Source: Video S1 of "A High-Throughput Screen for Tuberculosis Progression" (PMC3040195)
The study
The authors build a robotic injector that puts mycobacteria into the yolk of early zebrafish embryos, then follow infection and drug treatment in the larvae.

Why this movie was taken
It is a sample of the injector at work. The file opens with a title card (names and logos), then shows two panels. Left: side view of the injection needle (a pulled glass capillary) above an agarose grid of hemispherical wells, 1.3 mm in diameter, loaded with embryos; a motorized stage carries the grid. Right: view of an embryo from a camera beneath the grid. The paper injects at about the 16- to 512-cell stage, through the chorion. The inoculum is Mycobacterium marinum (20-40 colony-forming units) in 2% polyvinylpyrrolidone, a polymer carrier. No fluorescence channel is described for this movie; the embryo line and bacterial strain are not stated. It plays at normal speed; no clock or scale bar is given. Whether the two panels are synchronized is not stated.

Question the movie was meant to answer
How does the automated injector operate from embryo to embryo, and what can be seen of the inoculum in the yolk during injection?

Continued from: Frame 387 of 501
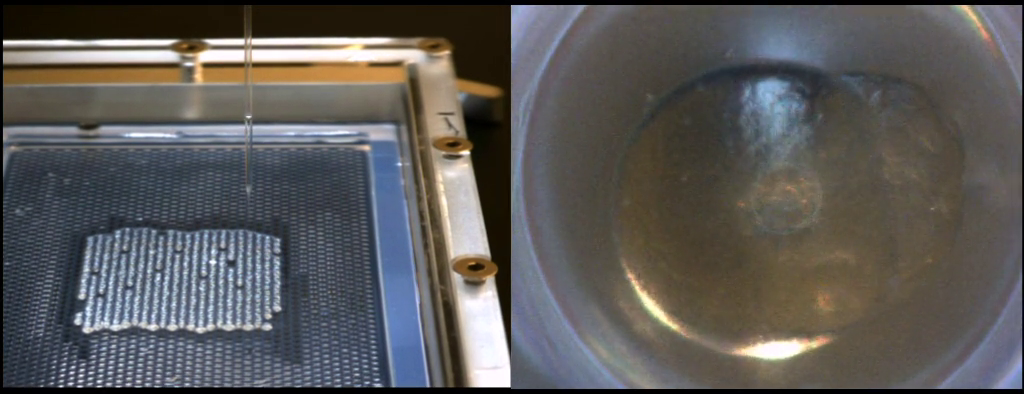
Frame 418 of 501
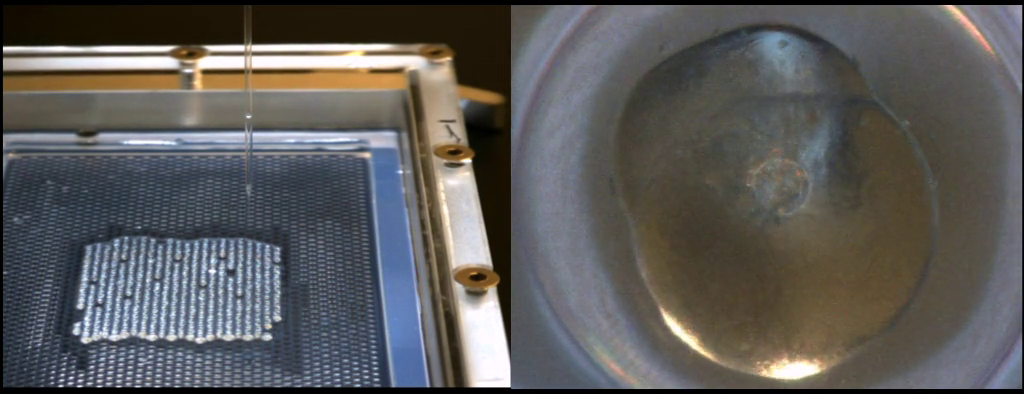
The needle meets two embryos close to the boundary between yolk and blastoderm, and neither yolk visibly collapses. The first has the clearest cellular cap here: many small rounded blastomeres on a smooth yolk cell, probably late cleavage or early blastula. On the yolk beside the cap, a dark hollow with a small glint opens inside a pale rim as the needle lowers; the glint swells into a bright flare and breaks into grains while the needle is still down. The grains dim as the capillary lifts but do not vanish. The cap's cells keep their arrangement, so the disturbance stays local.

The next embryo's cap looks smooth, with no resolved cells, and overlaps the yolk obliquely. Grains spread past the ring's usual edge and draw back toward a thin arc mostly before the capillary lifts, so this settling happens around a needle still in place. The axis lies where grey cap and yolk seem to overlap. If the cap tilts toward the camera, the needle enters yolk from above; if it tilts upward, the tip could cross blastoderm, so embryo pose may limit targeting. No distinct deposit appears.

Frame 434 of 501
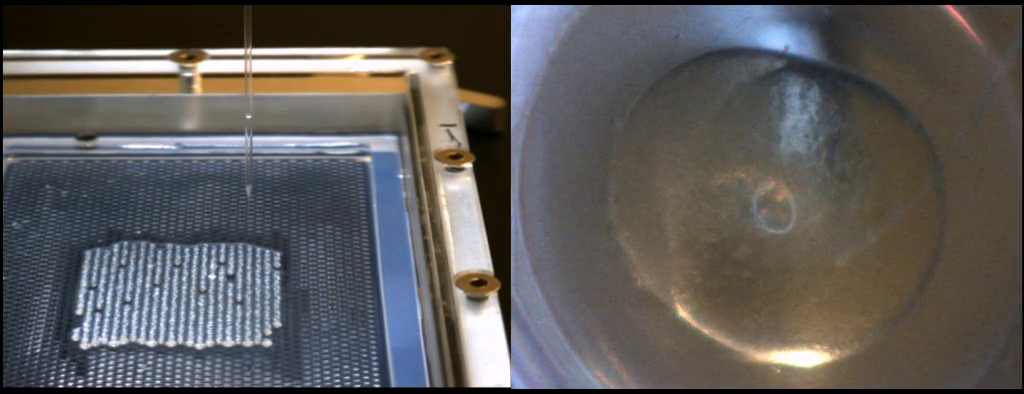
The yolk cell of a new embryo takes the needle, dimples locally and begins to relax while still in view. Its outline is almost circular, with only a narrow, slightly bumpy strip along one side, probably blastoderm. This embryo may therefore be seen nearly along its animal–vegetal axis, with one compartment in front of the other, so how much yolk faces the needle cannot be judged.

The ring is present from the start but small and oval, as in the earlier off-centre embryo, which fits a lens image that depends on embryo shape and pose. A glint then flares at the ring's edge beside a hollow, grains scatter outside it, and the pale streak frays toward the needle's axis. The glint dims gradually while the needle is down, then dims further, and the streak shortens toward its arrival form, as the capillary lifts; the ring and faint grains stay. The outer margin barely moves, so the strain is local and at least partly elastic. No distinct inoculum deposit can be told apart from the remaining grains.

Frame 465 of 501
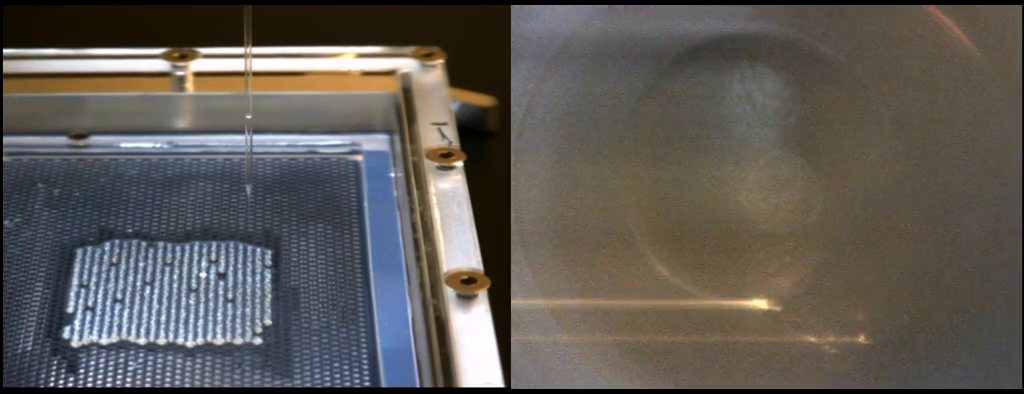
With no embryo on the axis, the needle gives a natural control: at the turn between two rows it strokes two host-free sites, and material that is probably inoculum becomes visible outside yolk. At the first, a fan of creases and a glint open at the tip while the neighbouring pale band bows. A faint oval outline grows beside the stationary tip. At the second, the band bows again, and a faint plume with a rounded end extends from the glint over a few frames, reaching roughly a third of a well's width, then stops growing. At both sites the needle then lifts, the glint vanishes and the band straightens, as elastic agarose would, while the oval and the plume stay behind. Growth from a still tip, and persistence without it, fit polymer suspension ejected and left in place, outlined by refractive index. The bacteria themselves are unresolved.

This strengthens the earlier host-free hint that the needle ejects fluid by position alone. Neither site shows the ring, supporting the yolk-as-lens reading. Visibility here does not prove retention in yolk, where granules and curvature could hide the same fluid.

Another embryo then slides in, too smeared to separate blastoderm from yolk.

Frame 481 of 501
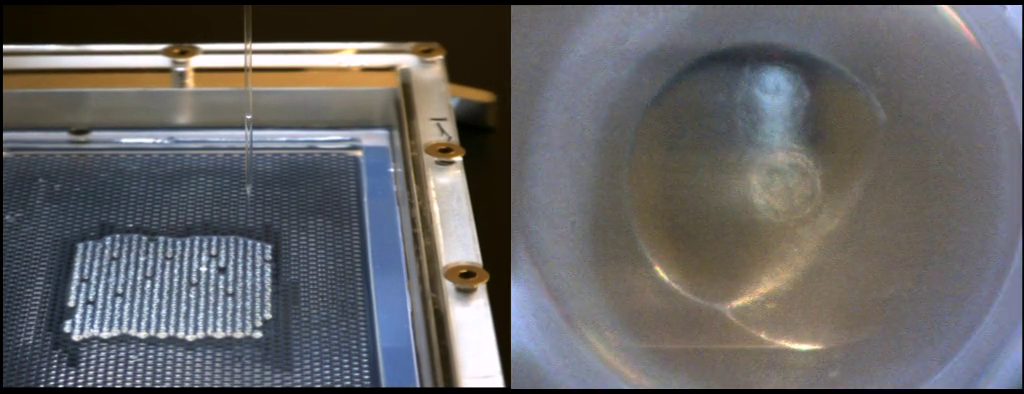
The yolk cell of this embryo takes the needle with only local disturbance, but that disturbance outlasts the needle. The embryo lies obliquely, its broad lobe, probably blastoderm, meeting the yolk along a knobbly, glinting margin that may be bulging blastomeres. The ring holds only faint texture on arrival. A bright point then flares inside it among grains and quickly fades, while fine grains stay within the ring, almost unchanged, through the capillary's lift and until the embryo leaves. Yolk outline and margin hold throughout, so pressure is not spread across the whole cell.

The grains therefore cannot be a needle still in place. They could be lasting wrinkles in chorion or yolk membrane, displaced yolk, or suspension left behind. The flare, in contrast, fades with the needle still down, so flare and grains are probably different things: the first perhaps the tip breaking through, the second what it leaves.

The next embryo has a smooth lobe, probably blastoderm, parted from the yolk by a sharp notch. Its smaller ring already encloses a second circle, probably part of the same refracted image, although motion still blurs the view.

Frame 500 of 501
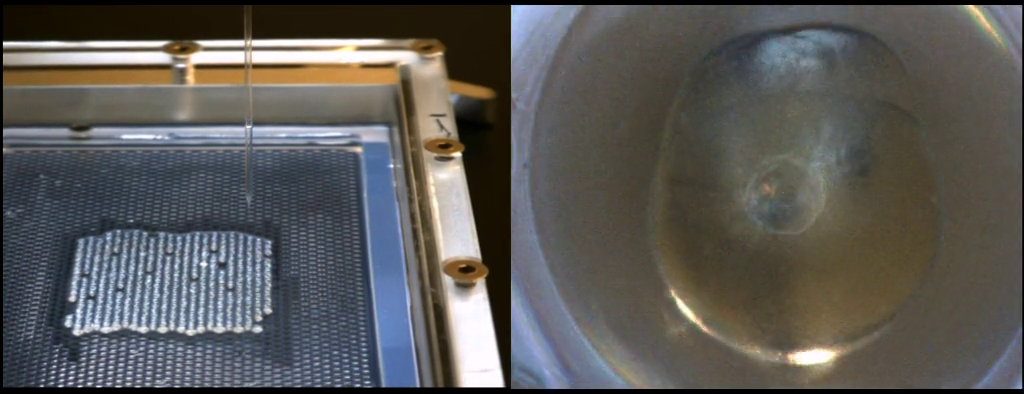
The first embryo's yolk cell shows the needle's stroke in stages, and the disturbance again stays local. As the capillary lowers, a soft haze spreads from the ring toward the usual side, then resolves into glinting grains beside a dark hollow. The yolk outline, the notch and the border with the smooth lobe, probably blastoderm, all hold. The haze is probably chorion or yolk surface denting before the tip comes into focus, though fluid could contribute. The capillary then lifts, and the grains dim only slightly before the embryo leaves, so little of this disturbance recovers in view.

The last embryo has a broad, smooth cap, probably blastoderm, on a rounded yolk cell. Its ring is clear on arrival; a hollow and small glint then appear inside, while the notch where cap meets yolk becomes less distinct, perhaps from slight pressing or tilting. The movie ends mid-stroke.

Across the series, yolk cells tolerate the needle without visible collapse, and the local disturbance usually outlasts it. The movie still shows no unambiguous inoculum in yolk, and it cannot show whether infection or survival followed.

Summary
An early zebrafish embryo is a cap of dividing blastomeres on one undivided yolk cell, which gives the injector a broad, cell-free target. Embryos appear through the fading title by frame 15, and the stage carries one after another under the needle, about one every 16 frames, until the movie ends mid-stroke (frame 500). In the embryos a ring is usually present first; as the capillary lowers, a glint or hollow opens on its axis and breaks into grains, probably chorion or yolk deforming around the tip, with or without fluid. No yolk visibly collapses or leaks. Some shapes partly recover as the capillary lifts (frames 291, 306, 385, 432), as elastic recovery would predict; in most embryos grains remain after the lift (for example frames 56, 166, 213, 324, 479). The needle also strokes host-free sites at row turns (frames 94-119, 439-464). Early readings of the ring as a droplet gave way to an overhead part imaged through a lens-like yolk. Infection and survival are beyond this movie.

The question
Partly answered. The operating cycle is clear: the stage centres a well, the capillary lowers about 2-4 frames later, stays down for roughly 10 frames, rises, and the grid steps on, whatever the embryo's pose and even without an embryo. Once the title fades the two panels are in step: tray steps, row turns and capillary strokes in the side view match the view from below. A later account of this injector's first version gives 1.8 seconds per embryo (PMC6322765). Ejection is well supported outside yolk: outlines grow from the still tip and stay after it lifts (frames 97-104, 443-450, 456-464). The inoculum in yolk is not answered: grains outlast the needle, but cannot be separated from lasting wrinkles, displaced yolk or optics, and bacteria are unresolved.

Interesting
1. Shape change and grains behave differently: outlines or rims tend to recover with the lift (frames 291, 306, 385), while grains often stay, or fade while the needle is still down (frames 303, 352). The difference is fairly certain, its cause is not; membrane wrinkles and retained fluid both fit the lasting grains. Test: inject a dyed carrier without bacteria and, separately, puncture without injecting, and compare what remains after the lift.

2. Stage and pose vary: one cap has a few broad lobes (frame 245), others many small cells (frames 286, 400), and some caps overlap the needle's axis. Young, abnormal or tilted embryos might be dosed differently, or the tip might cross blastoderm. Variation is fairly certain; consequences are a guess. Test: record stage and pose, inject a fluorescent tracer, then map deposits and score survival.

3. The ring precedes the flare, looks much the same with the capillary up or down, varies between embryos (frame 257) and is absent at host-free sites, so the yolk probably acts as a lens for something overhead, not for the moving tip. The lens reading is moderately certain; the object, upper capillary or lamp, is a guess. Test: move the lamp and the capillary separately over embryos and matched transparent beads, and compare with ray tracing.

